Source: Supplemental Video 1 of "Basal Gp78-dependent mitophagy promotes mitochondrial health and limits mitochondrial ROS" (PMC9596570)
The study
The authors use HT-1080 human fibrosarcoma cells, with and without the ER ubiquitin ligase Gp78, to examine how mitochondria are removed by autophagy when no damaging drug is added, and how this relates to mitochondrial condition.

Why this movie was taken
It is part of live imaging of HT-1080 cells expressing tandem GFP-mRFP-LC3 (tfLC3), an autophagosome reporter, and labelled with MitoView 633, a mitochondrial dye whose brightness depends on membrane potential. Imaging was by spinning disk confocal at 37 °C, one time point every 10 s. The faint underlying signal is the raw MitoView 633 image. Blue outlines mark mitochondria detected by the SPECHT software; yellow outlines mark puncta positive for both GFP and mRFP, taken as phagophores or autophagosomes. Outlines appear on one cell; the analysis was designed to select a single complete cell. Single panel; no clock or scale bar is visible in the frames supplied. Whether it shows one Z slice or a projection is not stated.

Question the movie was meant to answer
Where are the LC3 puncta relative to mitochondria over time, and how bright is the MitoView signal where they lie?

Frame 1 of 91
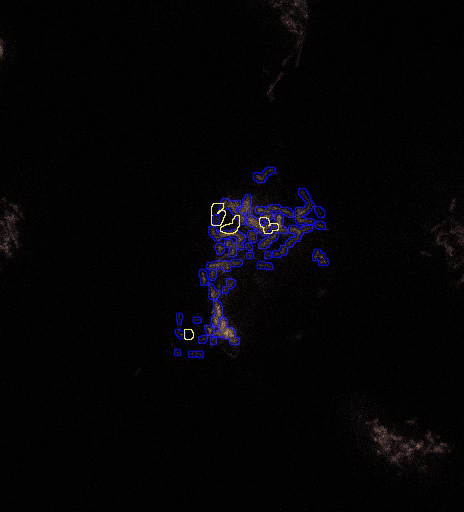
Healthy mitochondria pump protons across their inner membrane, and this HT-1080 cell's mitochondria hold MitoView 633 according to that potential, so dim signal can mean depolarization, but also less mitochondrial mass or organelles out of focus. Autophagy works alongside them: a phagophore carrying lipidated LC3 grows around cargo, seals into an autophagosome and fuses with lysosomes. Acid then quenches the GFP of tfLC3 while mRFP persists, so puncta positive for both mark compartments not yet strongly acidified. Gp78, an ER ubiquitin ligase, has been linked to basal mitophagy in this cell line in other work (PMC10638097); this cell is described only as HT-1080, so it probably still has Gp78. With no damaging drug added, the experiment asks whether these compartments associate with mitochondria of low potential.

At the start, the cell retains potential across much of its mitochondrial population: short tubules and fragments crowd one region, and a narrow tract leads to a brighter cluster. Autophagic structures are already present, several within or beside the crowded mitochondria and one among small, dim fragments at the periphery. Two groups enclose or overlap small detected mitochondria, but the crescent-shaped and peripheral ones contain little MitoView signal. Those could hold depolarized mitochondria or no mitochondria at all; one frame cannot show engulfment.

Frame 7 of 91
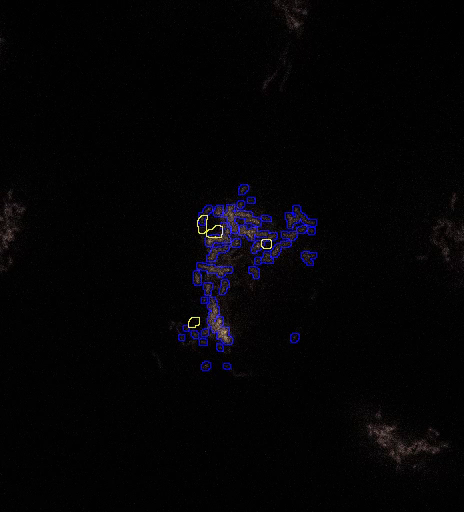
Over this minute the cell keeps its autophagic structures near mitochondria without a visible loss of potential across the population: the crowded region, narrow tract and bright cluster all still retain MitoView. LC3 groups persist at the edge of the crowded mitochondria, within them, and among the dim peripheral fragments, so these are probably lasting structures. The edge group repeatedly joins and separates, which fits neighbouring autophagosomes or phagophores jostling together better than one steadily growing membrane.

Further LC3 puncta were detected for tens of seconds, including one on the bright cluster and others in mitochondria-poor cytoplasm, then several were lost together within 10 s. Acid quenching of GFP after lysosome fusion could remove a punctum, but such synchrony points more to focus or detection threshold. LC3 therefore lies beside both strongly and weakly labelled mitochondria, and proximity alone does not show capture. Small fragments shift and reappear between time points, so fission cannot be inferred.

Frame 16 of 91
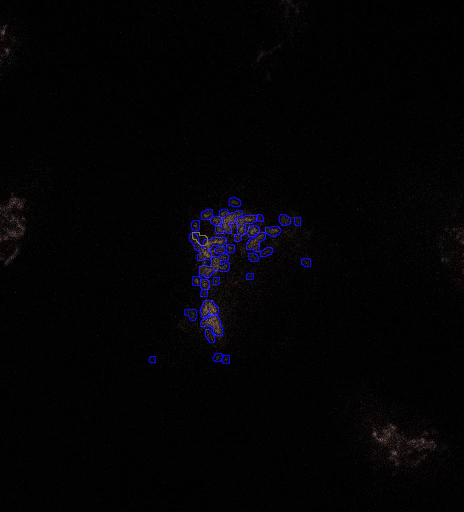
The cell keeps one LC3 structure at the edge of the crowded mitochondria at every time point over these 90 s, while its other double-positive compartments come and go. The mitochondria beside it surround a round pocket that holds only about a quarter of their MitoView signal, and the LC3 stays on the pocket's outer rim, first as a wide curved group and then as a smaller, elongated one. This fits a phagophore or autophagosome cluster held against a large organelle or a mitochondria-free patch, perhaps through ER contacts. The pocket's contents are unlabelled, so neither enclosure nor depolarized cargo is demonstrated.

The structures inside the crowd and beside the peripheral fragments were lost together, detected again 10 s later, then lost together once more. The peripheral site was positive again for the last time about 40 s after that, with brief puncta beside the tract, in the crowd and on the bright cluster. Acidification would not reverse this way, so focus or threshold is the likelier explanation.

The cell's outlying mitochondria are detected less often and its MitoView falls by about a sixth; one neighbour dims as much, so focus drift or bleaching could explain this without depolarization. The main crowd and bright cluster still retain MitoView.

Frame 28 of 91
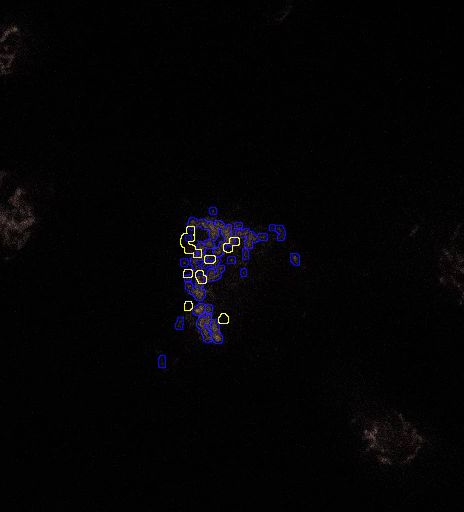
The cell now shows many more autophagic compartments that are not yet strongly acidified: one double-positive LC3 group at the start of these two minutes becomes three within 10 s and about ten by 50 s, then four to eight. Phagophores usually take minutes to form, so simultaneous birth is unlikely; vesicles moving into focus or crossing the detection threshold probably contribute, alongside any real recruitment of LC3.

Most of these compartments lie at the edge of the crowded mitochondria or among them. One site on the bright cluster is detected at five successive time points, and another recurs in the mitochondria-poor cytoplasm beside the tract and cluster, so both are probably lasting structures. Groups link into a chain within the crowd and then separate, which again suggests clustering vesicles. LC3 on the rim of the MitoView-poor pocket is missed and regained more than once, and ends as a large crescent following the pocket's curve. Return to the same rim fits a persistent structure detected intermittently, though successive vesicles docking there would look alike.

The cell's crowd and cluster still retain MitoView, almost unchanged, while one neighbour dims and another brightens. More LC3 therefore appears without a clear loss of potential, and capture remains unproven.

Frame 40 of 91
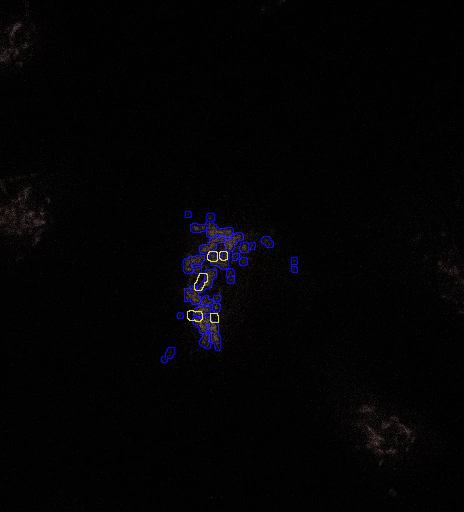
The cell keeps autophagic compartments that are not yet strongly acidified among its crowded mitochondria for nearly all of these two minutes, with a single 10 s gap, while those at the edge are lost. The crescent on the pocket rim is missed 10 s after it was seen, returns as a two-lobed group, and is detected again about a minute after the crescent for two time points before it goes. Acidification could explain its final loss, but focus or threshold could as well.

A second site, midway along the mitochondria, is the steadiest over the last minute: LC3 is detected there at seven of eight time points with little displacement, compact, then branched, then elongated. Such shape changes in one place suggest several vesicles clustering, or one structure turning, rather than transport along the tract. New puncta are detected at the top of the bright cluster over the last 20 s.

The final pair in the crowd overlaps MitoView about as strong as in the average detected mitochondrion, so these compartments do not mark a local loss of potential. The dim outlying fragments attract no detected LC3, so weak MitoView alone does not predict association. The cell's MitoView dims by about a tenth, as in its neighbours, so specific depolarization is not established.

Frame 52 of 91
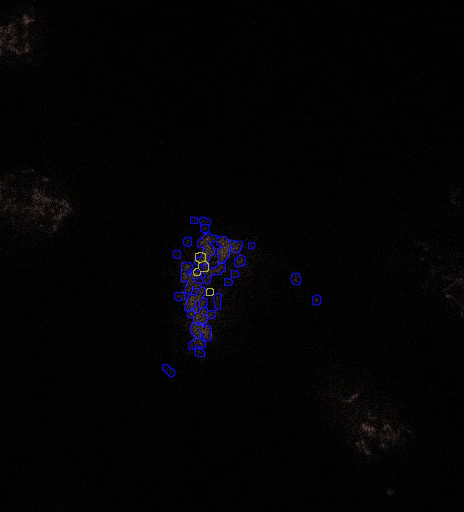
The cell holds one LC3 group at the margin of its lower mitochondria for most of this interval, detected at nearly every time point for about 100 s, once as a long curved string, so it is probably a lasting phagophore or autophagosome cluster. Other double-positive compartments return to a few mitochondria-rich sites, inside the crowd, along its far edge and beside the tract. The total rises from two to five within 10 s, and later falls from eight to two within 20 s. Autophagosomes cannot form and acidify that fast, so lasting or moving vesicles probably cross the focus or detection limit. The rise I described at frame 28 may therefore owe more to detection than to LC3 recruitment.

A hooked LC3 group at the crowd's edge is lost within 10 s, and the interval ends with a short chain in the crowd and one punctum beside the tract. The chain overlaps a small detected mitochondrion, which shows proximity rather than engulfment.

The mitochondria now form a more continuous, tapering band that still retains MitoView, probably through organelle movement or a changing focal plane. Two fragments lie apart from the band, and LC3 is detected beside the outer one at a single time point. So brief a contact shows no stable recruitment to these isolated, weakly labelled mitochondria.

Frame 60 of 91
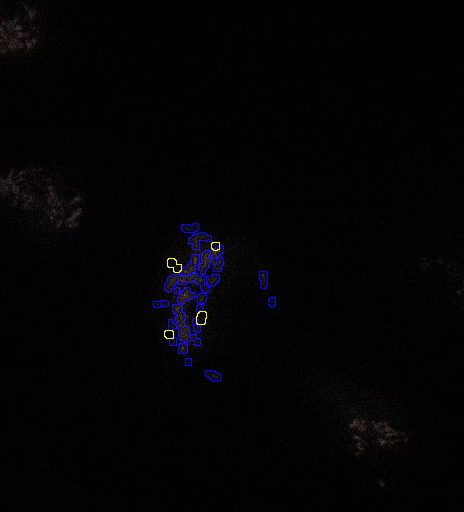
The cell's autophagic compartments now mostly lie at the margins of its mitochondrial band rather than inside it. LC3 groups detected within the band are lost by the end of these 80 s, while four remain along its flanks. Two flank structures last: one beside the upper band is detected at all but one time point from 10 s onward, and one beside the lower band for the final 40 s. Both are probably phagophores or autophagosomes that stay put, perhaps tethered there. They enclose less than half the MitoView of detected mitochondria, which could mean depolarized cargo or none. The other sites are occupied intermittently, and the rise from three groups to six and back within 20 s again suggests detection limits.

Two outlying mitochondria move steadily toward the band and each other. The band shifts the same way but less far, while neighbouring cells do not follow, favouring cell movement, edge retraction or transport over stage drift. These fragments attract no detected LC3. The band looks narrower, and its MitoView falls by about a fifth while one neighbour holds steady and another dims less. Shared bleaching alone does not explain that. Partial loss of potential is possible, but so are mitochondria leaving the focal plane as the cell changes shape.

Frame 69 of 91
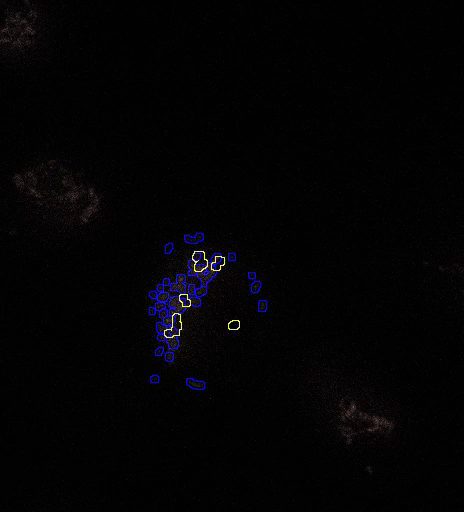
The cell's double-positive compartments return from the margins to the mitochondrial band. Over these 90 s they fall from four groups to one, then rise to five, with LC3 overlapping detected mitochondria at the top, middle and lower part of the band. The lower flank structure escapes detection and is back 20 s after it was last seen, too quickly for acidification and renewed LC3 recruitment, so it probably persisted unseen. The final elongated group nearby could be that structure moving onto the band, or neighbouring vesicles clustering. Overlap still does not show engulfment. Another punctum, first detected 10 s before the end, lies in the mitochondria-poor oval between the band and the outlying fragments, which probably contains the nucleus, so it may sit above or below the nucleus.

The mitochondria now appear as smaller, dimmer pieces. Fission or partial loss of potential is possible, but falling signal could also break up detection. The band's MitoView drops by more than a tenth while two neighbours hold steady, so bleaching common to all cells is not enough; defocus in this reshaping cell remains an alternative to depolarization. The outlying fragments keep moving toward the band without detected LC3. Neighbouring cells shift in different directions, which favours cell movement or shape change over stage drift.

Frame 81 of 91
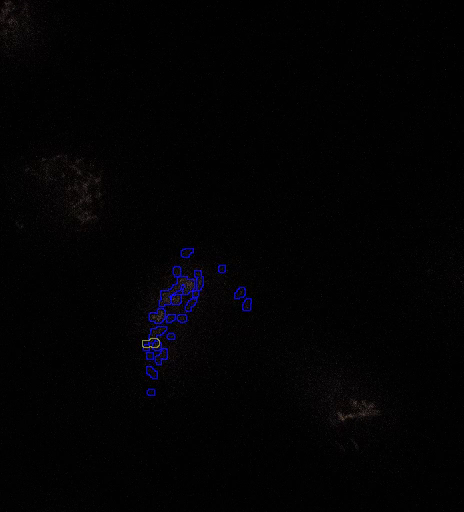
The cell's detected autophagic compartments dwindle over these two minutes, from five double-positive LC3 groups to one overlapping the lower mitochondrial band. The decline is uneven: groups within the band form a chain and rearrange, detection falls from five to one within 10 s, stays at one or two, then recovers to four. Real acidification may remove some, but fading signal or focus must explain part of this.

Two structures stand out as lasting. One lies in the mitochondria-poor oval, probably over or under the nucleus, and is detected at eight of ten time points across 90 s; the other hugs the inner flank of the lower band for about as long. Both are missed for 10 to 20 s and return, so a later loss need not mean that a lysosome has quenched their GFP. With no detected MitoView there, the first may carry depolarized mitochondria or non-mitochondrial cargo. It drifts the same general way as the outlying fragments, which favours movement of the cell body over separate transport. Another LC3 punctum lies beside an outlying fragment at one time point only, too briefly to show recruitment.

Larger mitochondrial pieces are again outlined in the upper band, weakening my earlier suggestion of fission. Fewer mitochondria are detected overall. MitoView now fades by about a tenth, as in the neighbours, so selective depolarization or removal remains unproven.

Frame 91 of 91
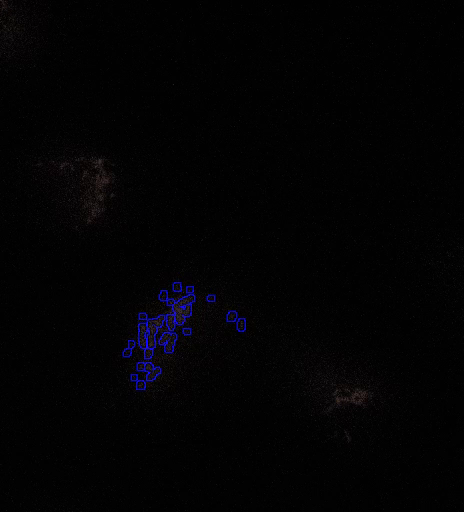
The cell ends with no detected double-positive autophagic compartments, but that probably does not mean its autophagosomes have all acidified. LC3 groups flank the mid-to-lower mitochondrial band, cluster on it and separate again. An elongated group overlaps the top of the band in the last 20 s and detection rises to five groups, then all five are lost within the final 10 s, which points to focus or detection limits. The punctum in the mitochondria-poor oval is detected again in two spells of 20 s, each slightly further along the path of the shifting cell, so I doubt that acidification ended the earlier one; it probably persisted unseen.

The mitochondrial band shortens as its upper end moves toward the lower end, and the outlying fragments travel the same way, still without detected LC3. Neighbours do not follow, so retraction or reshaping of the cell is likely.

Remaining MitoView signal shows that some potential persists, and it falls only slightly in these 100 s, so no selective depolarization is shown. The movie supports recurring LC3 proximity to mitochondria, but not completed mitophagy.

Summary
Mitochondria that maintain a membrane potential retain MitoView 633, while autophagosomes built from LC3-bearing phagophores carry cargo to lysosomes. Acid quenches GFP before mRFP, so the double-positive puncta are compartments not yet strongly acidified; in other cells some of these have already met lysosomes (PMC8732932). Over 15 minutes without a damaging drug, this HT-1080 cell repeatedly had such compartments in or beside its mitochondria-rich cytoplasm.

At 0 min, LC3 groups lay in the mitochondrial crowd, at its edge and among dim peripheral fragments; only one was detected at 2.5 min, about ten at 3.3 min, five at 14.8 min and none at 15 min. Those swings are too fast for repeated formation and acidification, so focus or detection limits probably contribute. Beneath them, a few sites stay occupied for 90 s or more, including the edge of the crowd, the middle of the band and its flanks, so lasting structures seen intermittently are likely.

The mitochondria changed from a crowd with a narrow tract to a tapering band by 8.5 min, then a shorter group displaced with the cell. MitoView in the brightest mitochondria fell by nearly two thirds, more than in two neighbours. The difference is clearest from 8.5 to 11.3 min, when it fell by about 30% while one neighbour held steady and the other lost about 14%. Partial depolarization or defocus in the reshaping cell could explain that; completed mitophagy is not shown.

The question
The movie answers partly. Most detected LC3 puncta lie on, between or at the edges of mitochondria (frames 1, 52 and 69), at sites reoccupied over time, but one in frame 69 sits well away from any detected mitochondrion. Mitochondria are crowded there, so some overlap could be chance. Two small outlying mitochondria have LC3 beside them only momentarily (frames 45 and 72).

MitoView where LC3 lies is mixed. It ranges from near background to above the average detected mitochondrion: about a third of LC3 outlines reach at least four fifths of that average and about a third less than two fifths. Compared with their immediate surroundings, LC3 sites show no consistent deficit, although the same measure clearly picks out a MitoView-poor pocket. The movie therefore does not establish a preference for low potential. Overlaid outlines, display-level intensities and intermittent detection (frames 16 and 91) limit this comparison. The cell is captioned only as HT-1080, probably with Gp78; without a knockout cell beside it, the movie cannot test Gp78's role.

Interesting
1. The mitochondria compact and shift with the outlying fragments, while two neighbours move in other directions, and this cell's MitoView fades faster than theirs (frames 52 to 69). Cell migration or rear retraction probably drives the movement; I am moderately sure of that, and unsure whether the fading is depolarization or focus. A membrane marker, Z-stacks and a potential-independent matrix marker would separate them, and inhibiting myosin II would test contraction.

2. LC3 repeatedly curves along the rim of a round, MitoView-poor pocket at the edge of the crowd (frames 12, 16 and 28). It could be autophagic vesicles gathered on a vacuole, endosome or lipid droplet, or a large phagophore around unlabelled cargo. I am fairly sure of the arrangement but not of its identity. Imaging LC3 with endosome, LAMP1, lipid and ER markers, or correlative electron microscopy, would identify it.

3. A punctum recurs from frame 68 to frame 90 in a mitochondria-poor oval that probably holds the nucleus, moving with the cell. It could carry depolarized mitochondria or non-mitochondrial cargo, or be a protein aggregate with no membrane. I am fairly sure the site is real, but unsure of its contents. A nuclear stain with Z-stacks, and LC3 imaged with a matrix marker and LAMP1, would place it and identify cargo and fusion.

